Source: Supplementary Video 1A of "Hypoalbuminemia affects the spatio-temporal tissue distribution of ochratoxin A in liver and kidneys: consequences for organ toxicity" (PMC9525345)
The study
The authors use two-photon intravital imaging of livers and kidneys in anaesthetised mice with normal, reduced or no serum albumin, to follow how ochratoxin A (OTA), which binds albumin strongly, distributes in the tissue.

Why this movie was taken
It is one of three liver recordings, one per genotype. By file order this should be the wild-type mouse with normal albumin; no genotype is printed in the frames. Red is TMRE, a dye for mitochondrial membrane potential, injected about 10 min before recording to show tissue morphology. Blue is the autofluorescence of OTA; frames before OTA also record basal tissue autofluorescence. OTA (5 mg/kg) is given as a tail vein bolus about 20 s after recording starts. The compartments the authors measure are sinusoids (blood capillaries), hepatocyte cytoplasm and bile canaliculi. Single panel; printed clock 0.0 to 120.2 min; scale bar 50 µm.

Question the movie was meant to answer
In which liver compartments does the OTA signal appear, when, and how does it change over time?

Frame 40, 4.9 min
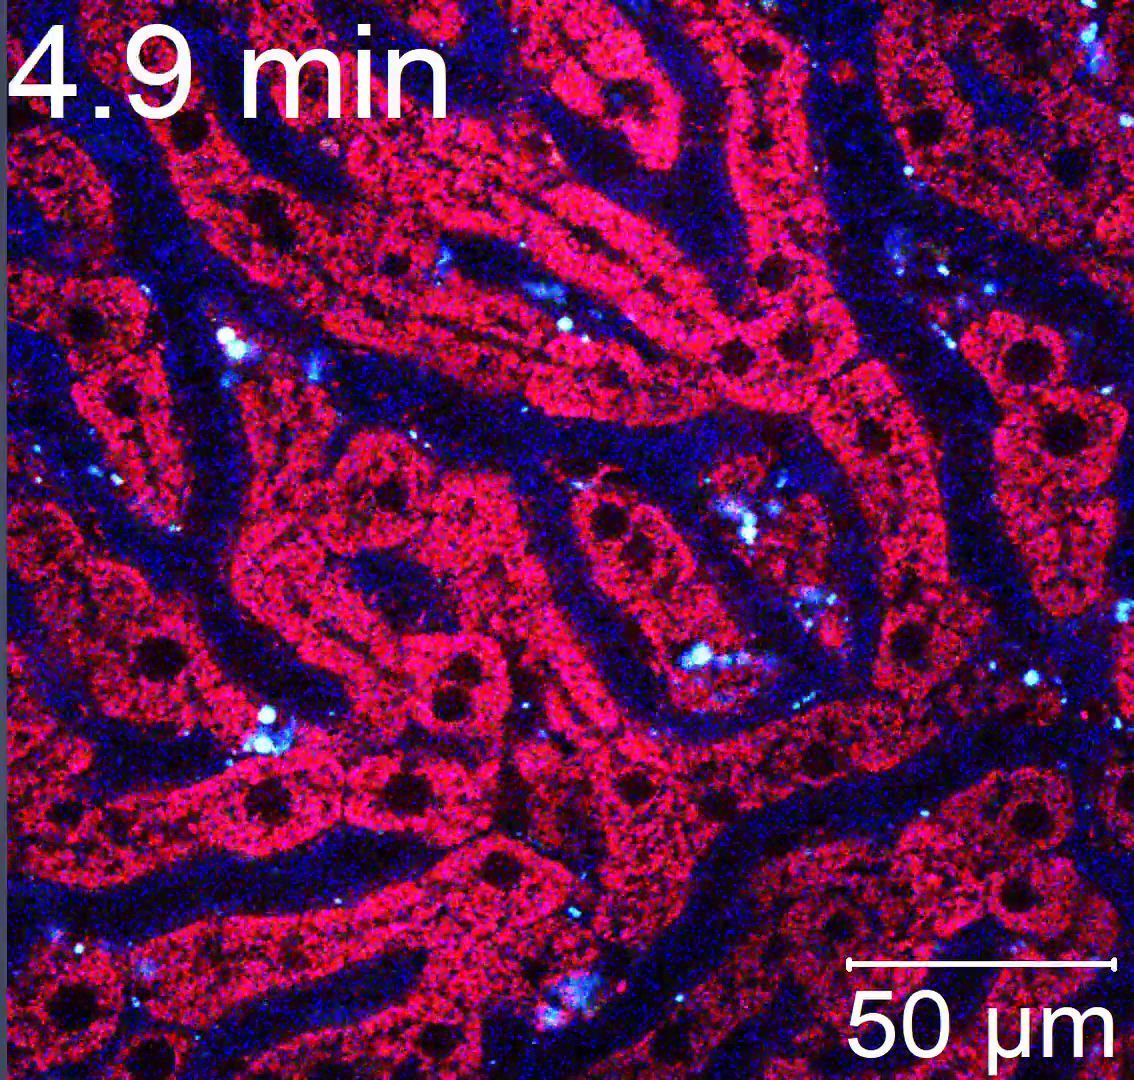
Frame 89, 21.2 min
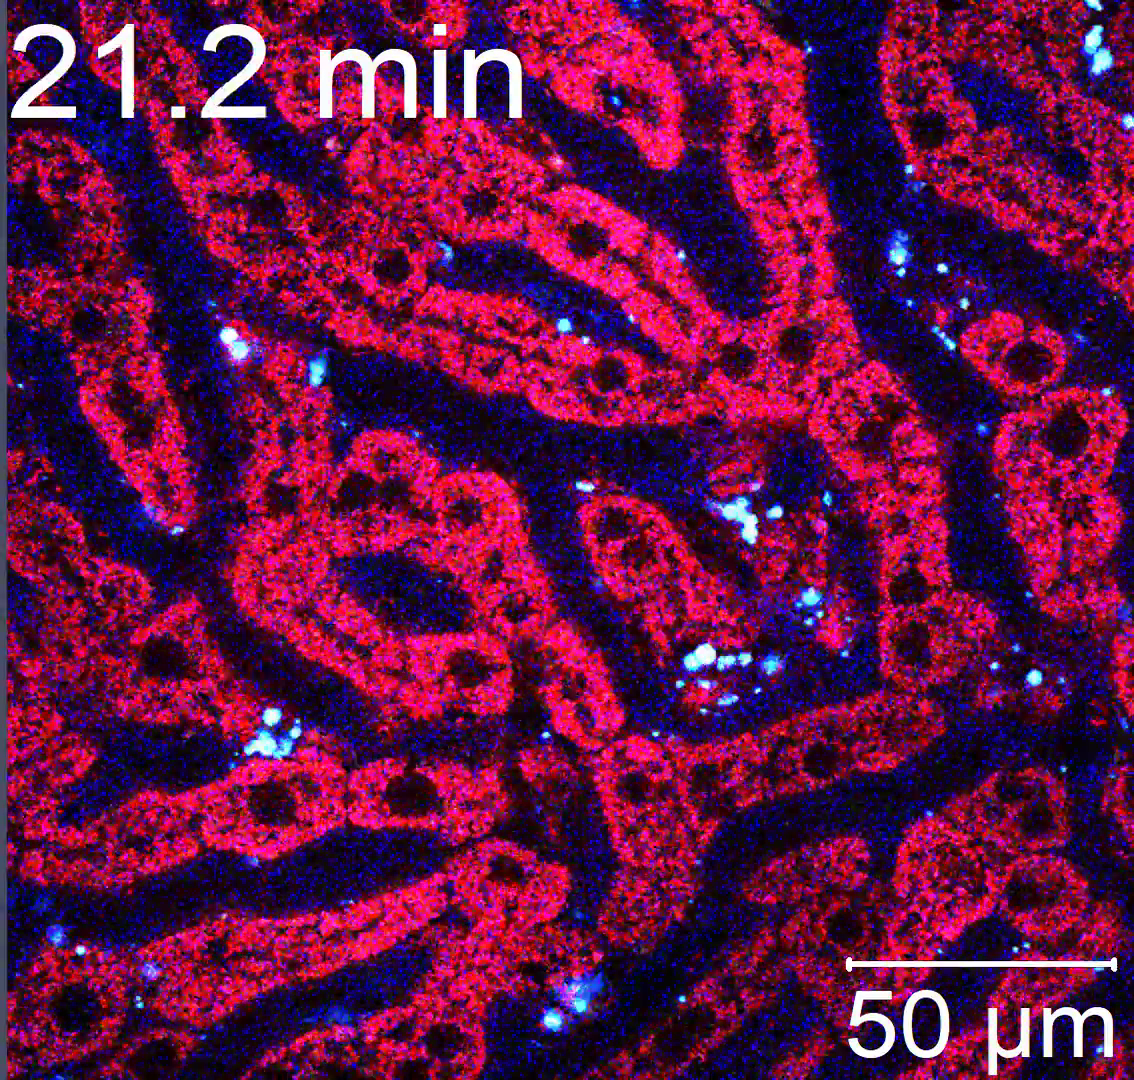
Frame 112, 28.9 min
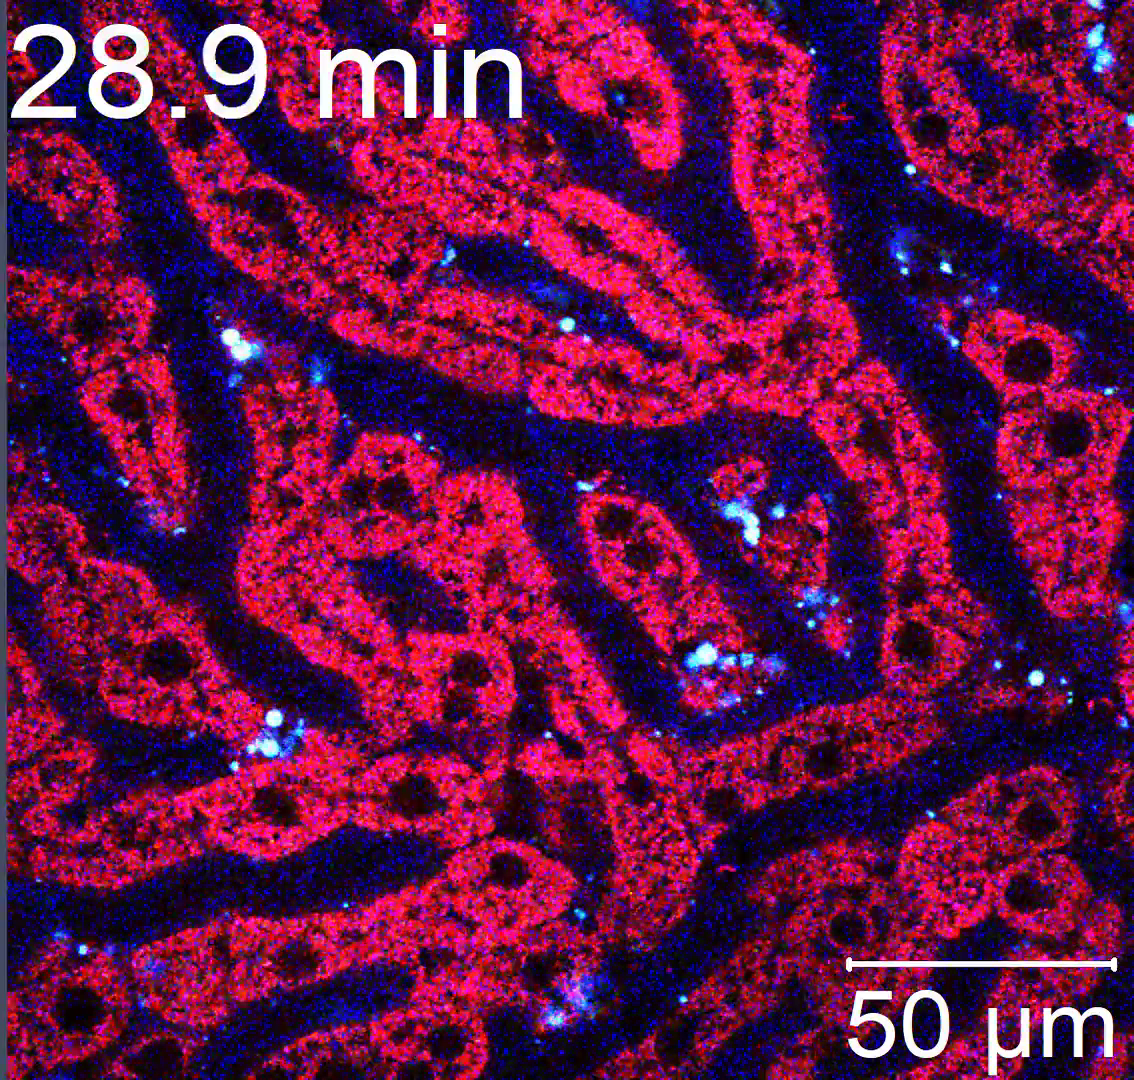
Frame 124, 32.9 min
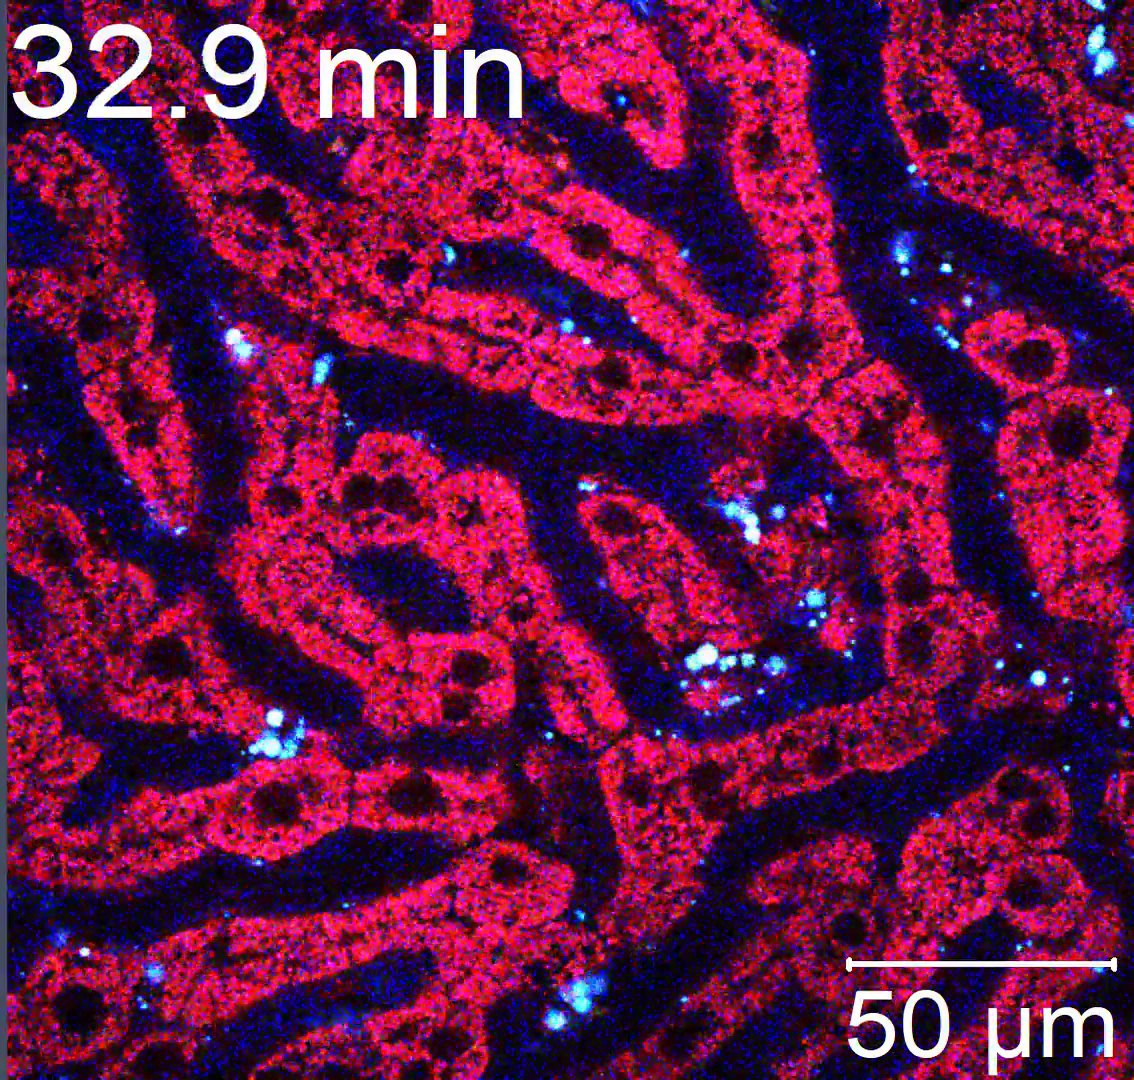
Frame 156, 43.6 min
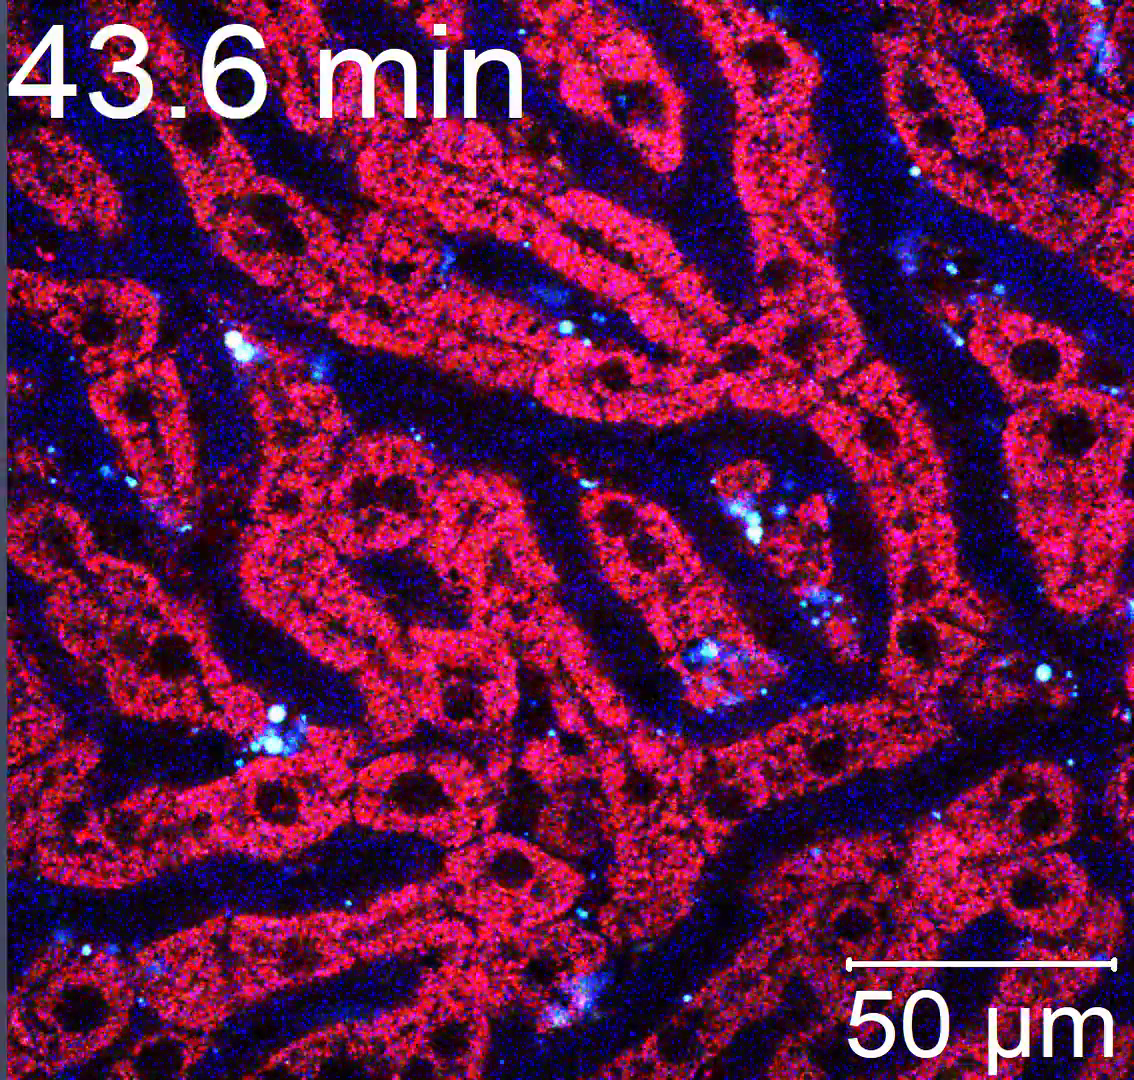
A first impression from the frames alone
Unassigned third-channel signal climbs in hepatocytes for two hours without following plasma OTA. Seen: my earlier measurements found this channel about triples in the cytoplasm, nearly linearly, while sinusoidal OTA falls and TMRE loses only about 5%. The hepatocytes shift in hue accordingly and look more speckled. The rapid scans of the first minute add almost nothing, which argues against a simple effect of laser dose. Established: flavoproteins, lipofuscin-like products and dye products can all emit at longer wavelengths than NAD(P)H. Inference: the hepatocytes may be changing redox state or accumulating a fluorescent product under anaesthesia, TMRE or imaging. The rise in all three liver recordings argues against OTA entry as the only cause.

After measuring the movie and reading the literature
Liver cell mitochondria slowly gain unexplained green light
In 3 of 3 mouse liver movies, the mitochondria-rich part of liver cells slowly gains a green signal over two hours, with or without blood albumin; the cause is untested, and could be a by-product of the dye, natural tissue glow or slow light damage.

The cause of this signal cannot be tested in this paper: all three liver mice received both TMRE and OTA, the kidney movies carry no usable green channel, and there are no spectra and no unscanned field at 2 h.

The observation itself holds, in 3 of 3 liver movies. In the wild-type movie hepatocyte green rises nearly linearly from about 13 to 40 display units over 120 min, while TMRE falls 5%, hepatocyte blue stays level and sinusoidal OTA declines. The heterozygote goes from 16.5 to 33.7, the homozygote from 17 to about 45, the last value read from a plot. OTA handling differs greatly between these mice, so plasma OTA is not the driver, though a delayed OTA effect remains possible. In both knockouts TMRE falls about a quarter, so 'only 5%' applies to the wild type alone.

The wild-type rise is real light: pixel variance grows in step with the mean, as photon noise should and a gain change should not. Sinusoidal green steps up with OTA and is then nearly flat. The fold change is less secure, because a third of hepatocyte pixels start near black.

The added green lies mainly in TMRE-rich cytoplasm. This fits a TMRE product and equally fits flavoproteins. Nuclei gain little in absolute terms, though up to 2.2-fold in relative terms, which scattered light could give (inference).

The reader's argument from rapid scans is partly upheld. In the 28, 22 and 34 rapid frames, green rises less per frame than in the slow frames after, in 3 of 3 movies. The difference is ninefold in the main movie, only 2.6-fold in the heterozygote, and the homozygote shows no rise at all. Slopes per minute match in the main movie only. A second test, on tissue that drifted into view in the homozygote, is mixed: the left edge shows no deficit, the outermost bottom strip gained far less than the interior, from an unusually bright start. Prompt photoconversion, known for other dyes, is therefore disfavoured but light damage is not excluded.

I put a TMRE product at 35%, flavin or other autofluorescence at 30%, light effects at 20%, OTA at 10% and instrument at 5%. Biliary secretion would have favoured the dye, but the canaliculus/flank ratio of green fell in 3 of 3 movies.

The paper names only blue OTA and red TMRE. Its Fig. 2A stills turn visibly orange by 120 min in all genotypes, without mention in the text I read. The practical message is modest: a green background can double or triple in a two-hour TMRE liver recording.

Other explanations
1. Flavoprotein oxidation or other natural autofluorescence: about 30%. For: mitochondrial location, slow, all three mice. Against: a steady 2-3-fold rise is large; hepatocyte blue (NAD(P)H plus OTA plus possible red bleed) does not fall consistently (main 71 to 72; MOESM2 97 to 76).
2. Light damage or photoconversion of TMRE: about 20%. Against: rapid frames add less green per frame in 3 of 3 movies. For, or not excluded: delayed damage; MOESM2 still rises in its rapid frames. The strip test in MOESM3 is inconclusive. Left entering edge: +8.3 against +5 to +7.5 units inside, no deficit. Bottom entering edge: outermost strip +0.7 (19.9 to 20.6) against about +7 inside, as light dose would predict, although its early tissue was unusually bright and its final level equals the interior (20.6 against 21-22). Overscan is unknown.
3. OTA or a delayed OTA effect on mitochondria: about 10%. Green does not follow plasma OTA, but 3 of 3 mice received OTA.
4. Instrument or display: about 5%. Against: sinusoids nearly flat after the bolus, constant variance/mean.

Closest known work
Nearest opened: PMC11543600: red dyes convert under light to blue-shifted products that appear in shorter-wavelength channels, through photo-oxidation including N-dealkylation. Same: red dye, new shorter-wavelength signal. Differs: confocal/STED, other dyes, prompt and light-driven. Left as new: a slow rise in TMRE-loaded liver in vivo whose dependence on scans looks weak.
PMC4814926 (opened by keyword): 810 nm two-photon light turns cyanine dyes into blue-shifted products. Differs: cyanines, directly light-driven.
PMC8166722 (opened by keyword): same group's earlier OTA/aflatoxin imaging with TMRE; no green drift in the passages returned.
PMC8353720 (not opened): NAD(P)H and FAD in hepatocytes in vivo, a lead for the flavin rival.
PMC3950152 (not opened): rhodamine 123 in hepatocyte mitochondria in vivo.

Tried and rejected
- Detector gain drift: rejected for the main movie (constant variance/mean).
- Red bleed-through: red level or falling.
- Drift: main movie at most about 6.5 px; both masks agree.
- Field-centre effect: r=0.05.
- Biliary secretion of the product: olive streaks suggested it, but that mask was chosen on late green. With a red-only mask, canaliculus/flank green falls in 3 of 3 movies: 0.70 to 0.56, 0.65 to 0.51, 0.56 to 0.52. Not supported.
- Entering-strip test for light dose: mixed, left edge against dose, bottom edge partly for it. Inconclusive.
- Kidney as control: green channel seems absent.
- First drift script failed, rerun.

